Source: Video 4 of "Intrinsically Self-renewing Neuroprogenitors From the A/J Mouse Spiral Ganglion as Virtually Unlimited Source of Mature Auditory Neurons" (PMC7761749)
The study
The authors isolate progenitor cells from the spiral ganglion (the auditory nerve ganglion) of neonatal A/J mice, grow them as floating spheres ("phoenix" cells), differentiate them by withdrawing growth factors, and characterise the resulting cultures.

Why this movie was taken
It belongs to a set of live recordings in which phoenix cultures, human fetal sphere-derived cultures and mouse spiral ganglion explants are exposed to glutamate, ATP or kainate. Here, phoenix cells differentiated for 7 days were loaded with the calcium dye FLUO-8 and stimulated with 100 µM kainate, a glutamate receptor agonist. The single panel shows a grey transmitted-light image overlaid with a false-colour signal, presumably FLUO-8, apparently running from blue through magenta and orange to yellow-white; the colour scale is not explained. Methods state one picture per second for 3 min; how this maps onto the file's frames, and when kainate was added, are not given. No scale bar is visible.

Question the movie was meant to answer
Does cytosolic calcium change in these cells when kainate is applied, and if so, in which cells and when?

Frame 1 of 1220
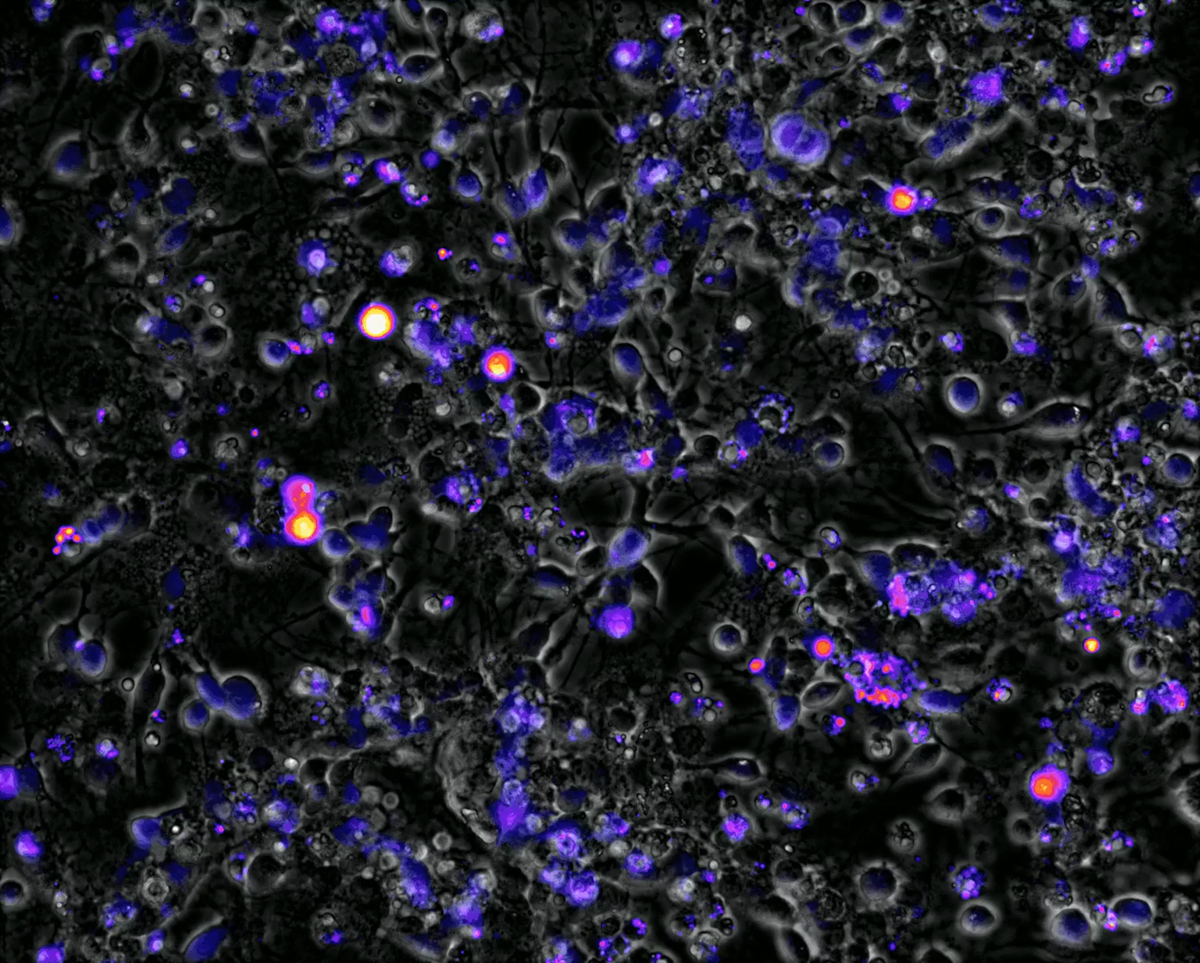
This culture descends from spiral ganglion progenitors and, after 7 days without growth factors, is a mixture. Oval or teardrop-shaped cells, some with long thin processes, look like young neurons. They lie among flatter cells, probably glia or undifferentiated progenitors, and many vesicles and fragments. Shape alone cannot settle these identities.

In the cochlea, spiral ganglion neurons receive glutamate from inner hair cells, mainly through AMPA receptors. Kainate opens AMPA and kainate receptors and, unlike glutamate, desensitises AMPA receptors only weakly, so it can hold a neuron depolarised. Calcium would then enter through voltage-gated channels, and through the receptors themselves if they are calcium-permeable. The experiment asks which cells have built this machinery.

The culture appears to be at rest, presumably before kainate. Most smooth oval somata carry little FLUO-8 signal, as expected if pumps and exchangers keep cytosolic calcium near 100 nM. The strongest signal sits in a few compact round bodies and granular clusters. These are probably dying cells that no longer control calcium, or debris and organelles that trapped dye. FLUO-8 brightness also depends on dye loading and cell thickness, so a response must be judged as each cell's change from its own baseline.

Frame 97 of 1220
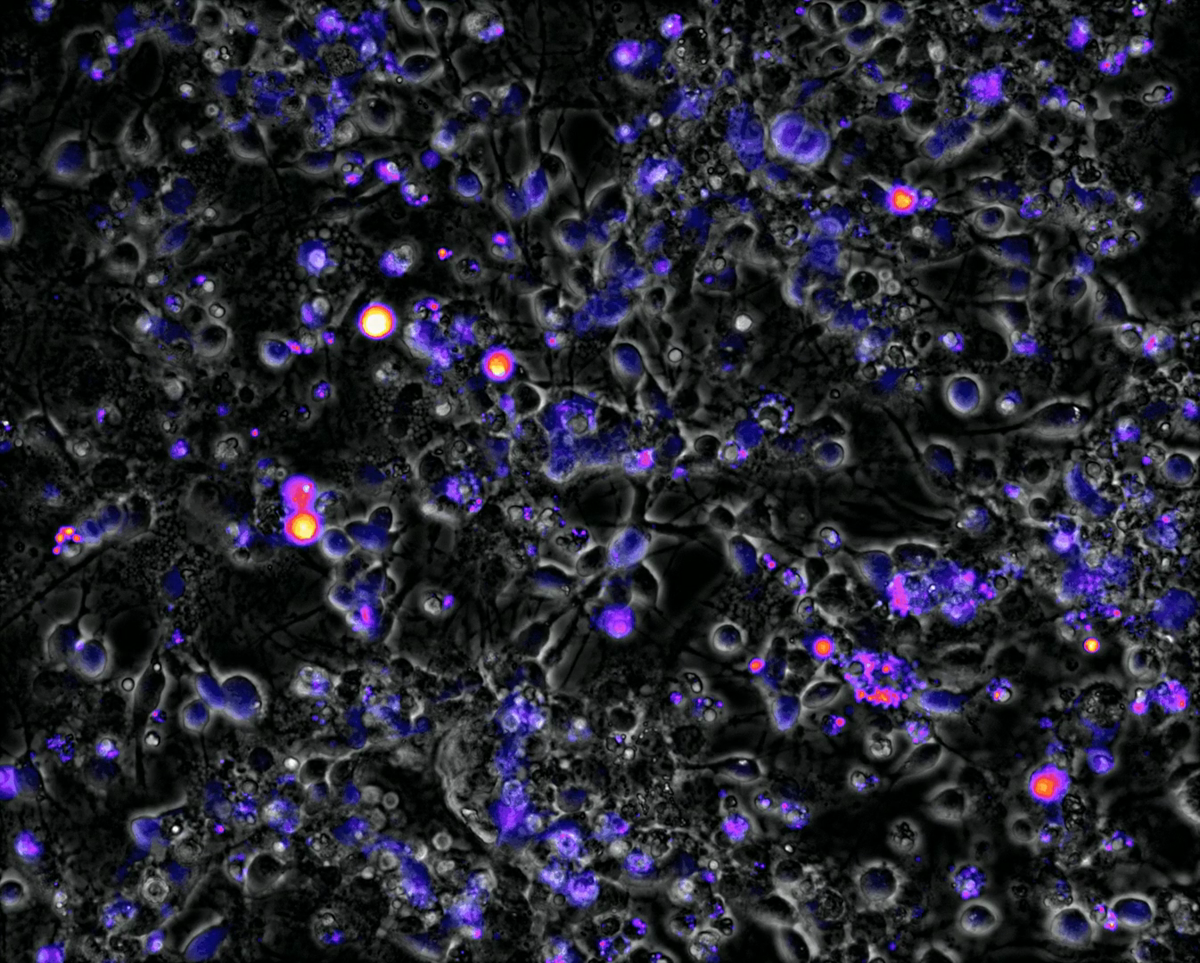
The culture is still holding its resting calcium. The smooth oval somata and the cells with processes keep the same low FLUO-8 signal, and there is no synchronous rise of the kind expected if kainate had reached many receptor-bearing cells. The weakly labelled cell beside the ring of vesicles, just right of the centre, carries its signal from the first frame, so it is not newly active. The picture is renewed only once in this interval, about halfway, so the file seems to hold each image for roughly 50 frames and gives just two observations of the resting state.

Between those two images the labelled structures dim together by about 4%, living-looking somata and bright bodies alike. A loss shared by such different structures fits mild bleaching or dye leakage better than calcium being pumped out. It makes a later rise easier to believe, but the silence cannot show that the cells lack glutamate receptors, because kainate has probably not arrived yet.

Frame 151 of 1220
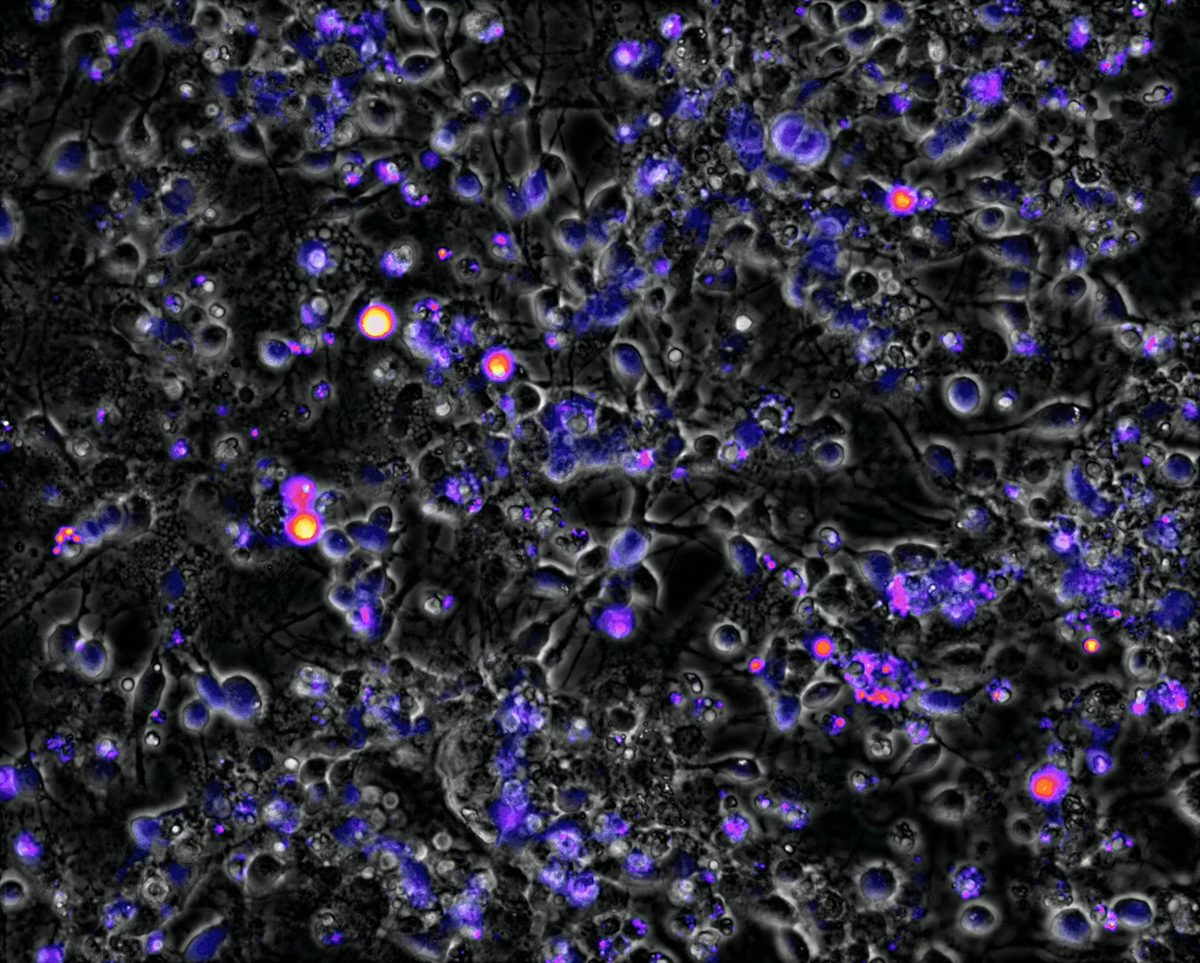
The culture is still at its resting calcium, and no cell mounts a clear response. The smooth oval somata and the cells with processes stay close to their earlier FLUO-8 levels, without the shared rise expected if kainate were depolarising a receptor-bearing population. The weak signal in the cell beside the ring of vesicles is unchanged, as expected of a resting cell with modest dye loading.

The labelled structures dim by a few per cent again. A drift shared by probably living and probably dying cells suggests mild bleaching or dye loss rather than active calcium extrusion, and it would work against a later rise, making one easier to believe. A faint out-of-focus ring now lies over the cells near the lower edge and shifts when the picture is renewed. It is probably a detached cell or particle carried in the medium, so local changes beneath it will need care. Kainate has probably still not reached these cells.

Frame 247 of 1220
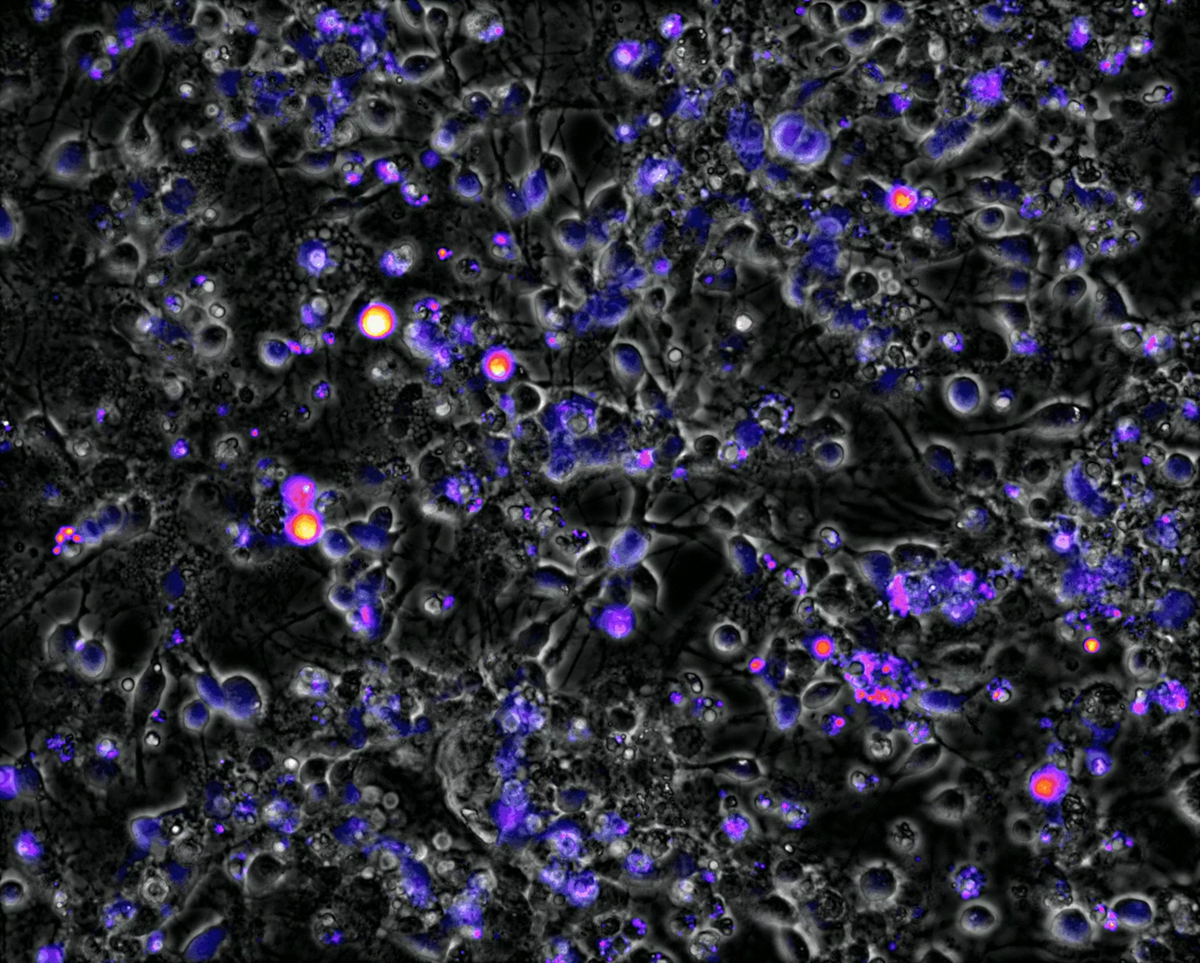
The culture is still holding its resting calcium, while a floating body crosses above it. No oval soma or process-bearing cell rises by more than the small differences between images, so the presumed young neurons show no visible spontaneous activity. Small weak FLUO-8 patches do come and go among the cells below the centre and to its right, each in a single image. Most lie next to the out-of-focus ring, which travels about three cell diameters up and to the left. Light from a dye-filled body above the layer would produce this; a calcium wave of the kind seen in immature cochlear supporting cells (PMC6484507) should spread outward from cell to cell instead.

The shared dimming continues and is now close to a tenth since the start, so bleaching or dye loss is real though slow. With only two images here, brief transients could be missed, especially in thin processes that carry little dye. The silence still cannot separate cells not yet exposed from cells lacking functional receptors.

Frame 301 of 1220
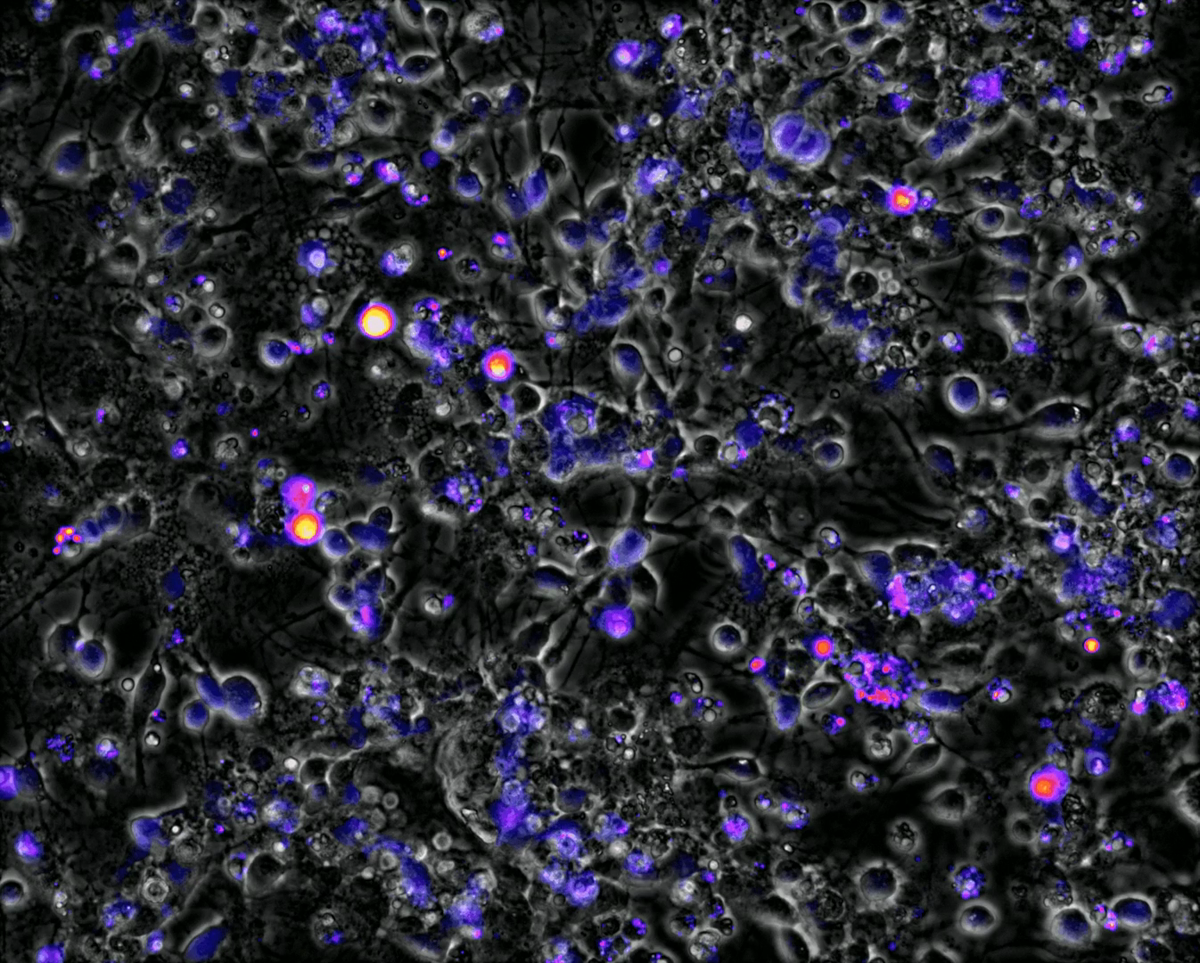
The attached cells stay at resting calcium, while the floating body sweeps more of them with its glow. For one image, FLUO-8 signal rises by about a third, and more in small fragments, in the group of somata and fragments beside the granular cluster right of the centre, then falls back. In the last moments a new granular patch appears instead, directly below an oval soma nearer the centre. The out-of-focus ring shifts the same way between the two images, keeping just ahead of the patch.

Calcium released from stores, or entering through channels, could light one such group and then another. That would be a coincidence, however, because the signal moves step for step with the ring, from one unrelated group of cells to the next. Stray light from a dye-filled, probably detached cell above the layer is the better reading. The somata and process-bearing cells away from this path are unchanged apart from the slow dimming, which argues against kainate having reached receptor-bearing cells.

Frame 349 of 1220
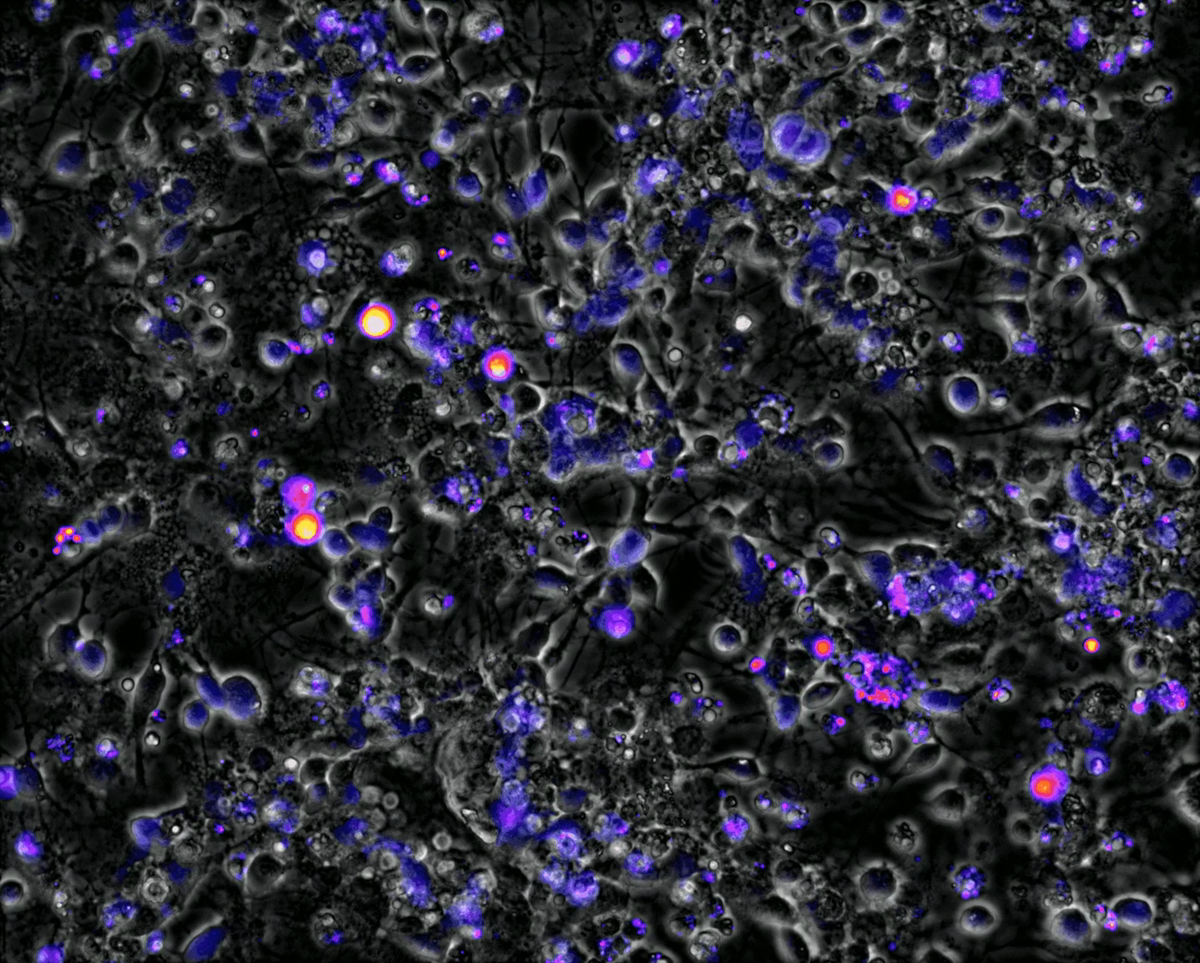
The culture shows no new behaviour here, because the file holds one image throughout. The granular patch below the oval soma, just right of the centre, keeps its weak FLUO-8 signal, and the out-of-focus ring stays beside it. This persistence cannot tell a lasting calcium rise from a body caught once in passing.

The presumed neurons, including those with long processes, and the flatter cells stay at baseline in this image. If the patch had marked the first arrival of kainate, other receptor-bearing cells should follow as the drug mixes, so the next fresh image will be more informative than this one.

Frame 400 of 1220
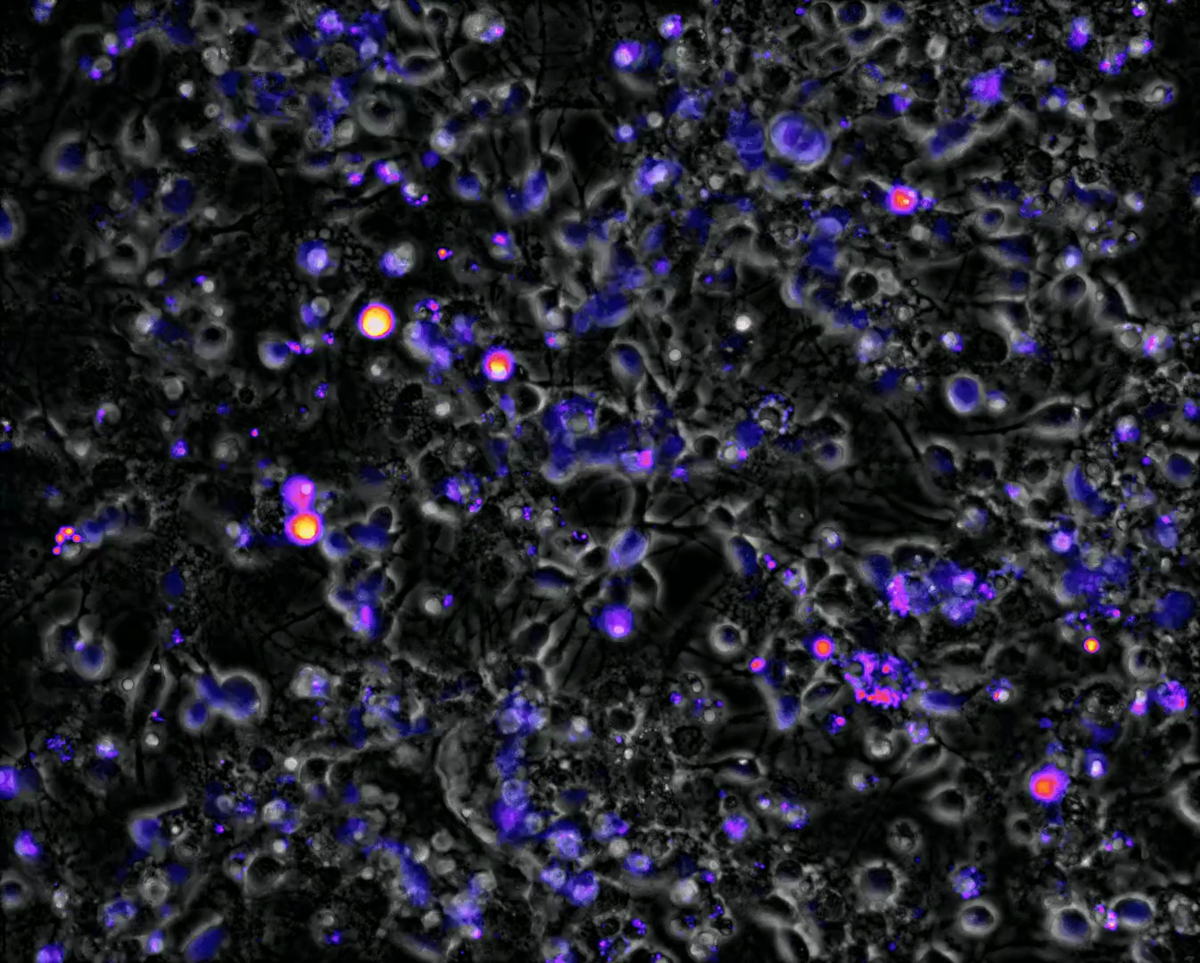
The culture's cells still hold resting calcium, and the suspected local rise follows the floating body away. When the picture is renewed early in this interval, the granular patch below the oval soma just right of the centre vanishes, and the out-of-focus ring has moved on by about two cell diameters. The soma itself loses only the extra glow next to the patch. A dye-bearing body above the cells now fits best, although a cell pumping its calcium back down at the same moment cannot be fully excluded.

At the end, all the cells blur together, somata and debris alike, so the focus has shifted. Transmitted light drops by about a quarter at the same moment, strongest on one side, so something may have entered the light path or disturbed the liquid surface. Adding kainate by pipette would do both, but an ordinary disturbance could look the same. Most somata do not brighten. Two places do: the cells around the centre and the round oval soma in the upper right. Both must be judged against the changed focus.

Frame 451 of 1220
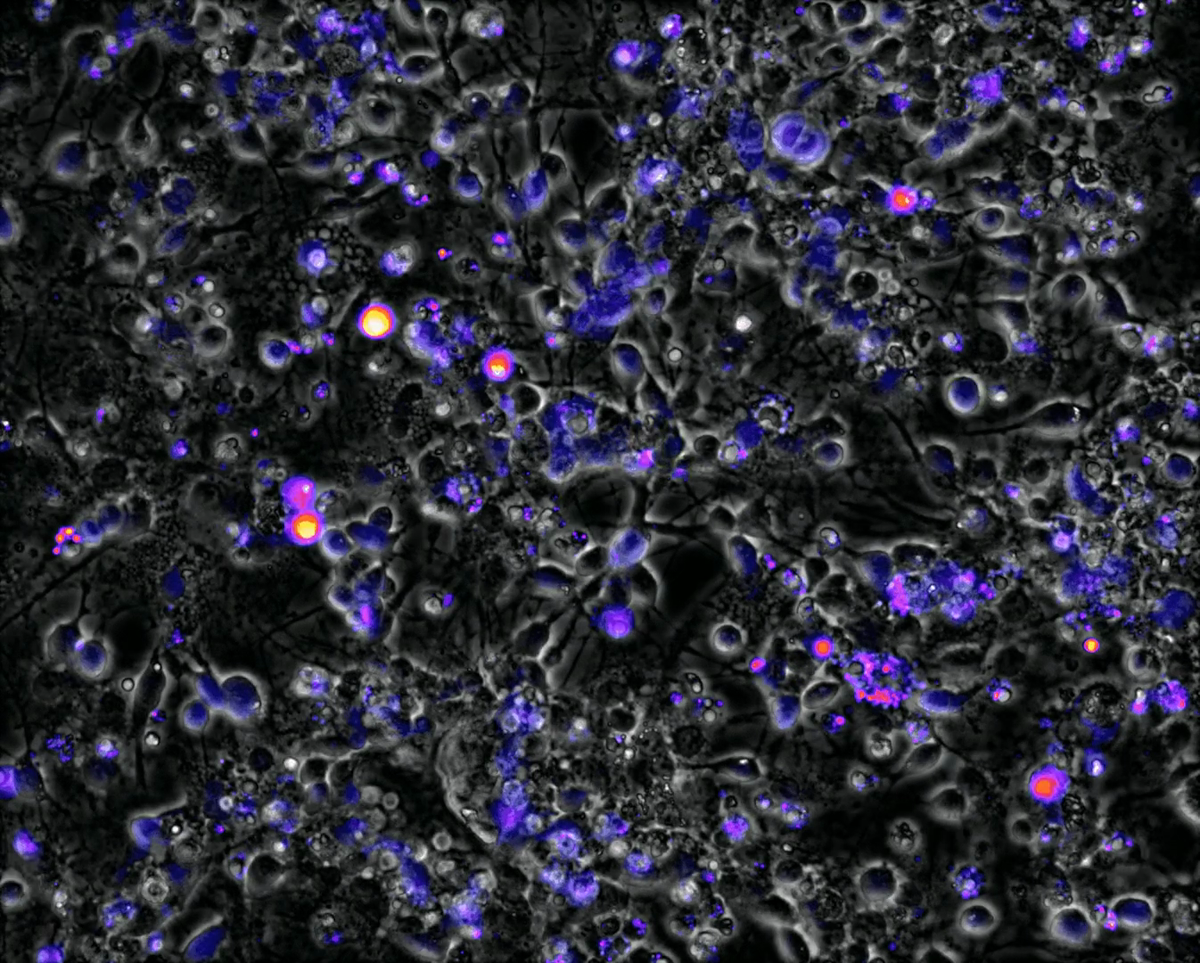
One round oval soma in the upper right brightens during the blurred image, while nearly all the rest of the culture holds resting calcium. Its FLUO-8 signal rises across the whole cell body by roughly half and is back at baseline once the picture is sharp; none of the other comparably solid labelled bodies rises to match. A brief calcium transient would look like this. A second small floating body is crossing just there, however, and its glow falling on the soma seems at least as likely. The broader glow over the central cells moves on with the first floating body, to the flat patches above the centre. One compact body below the centre loses some of its bright core on refocusing, which is probably optical.

The blur fills one image. Two floating bodies travel farther per image across it than before or after, so the medium probably surged. With the dip in transmitted light, this makes it the best candidate for kainate addition, though nothing marks it as such. If so, the first image afterwards shows no shared response.

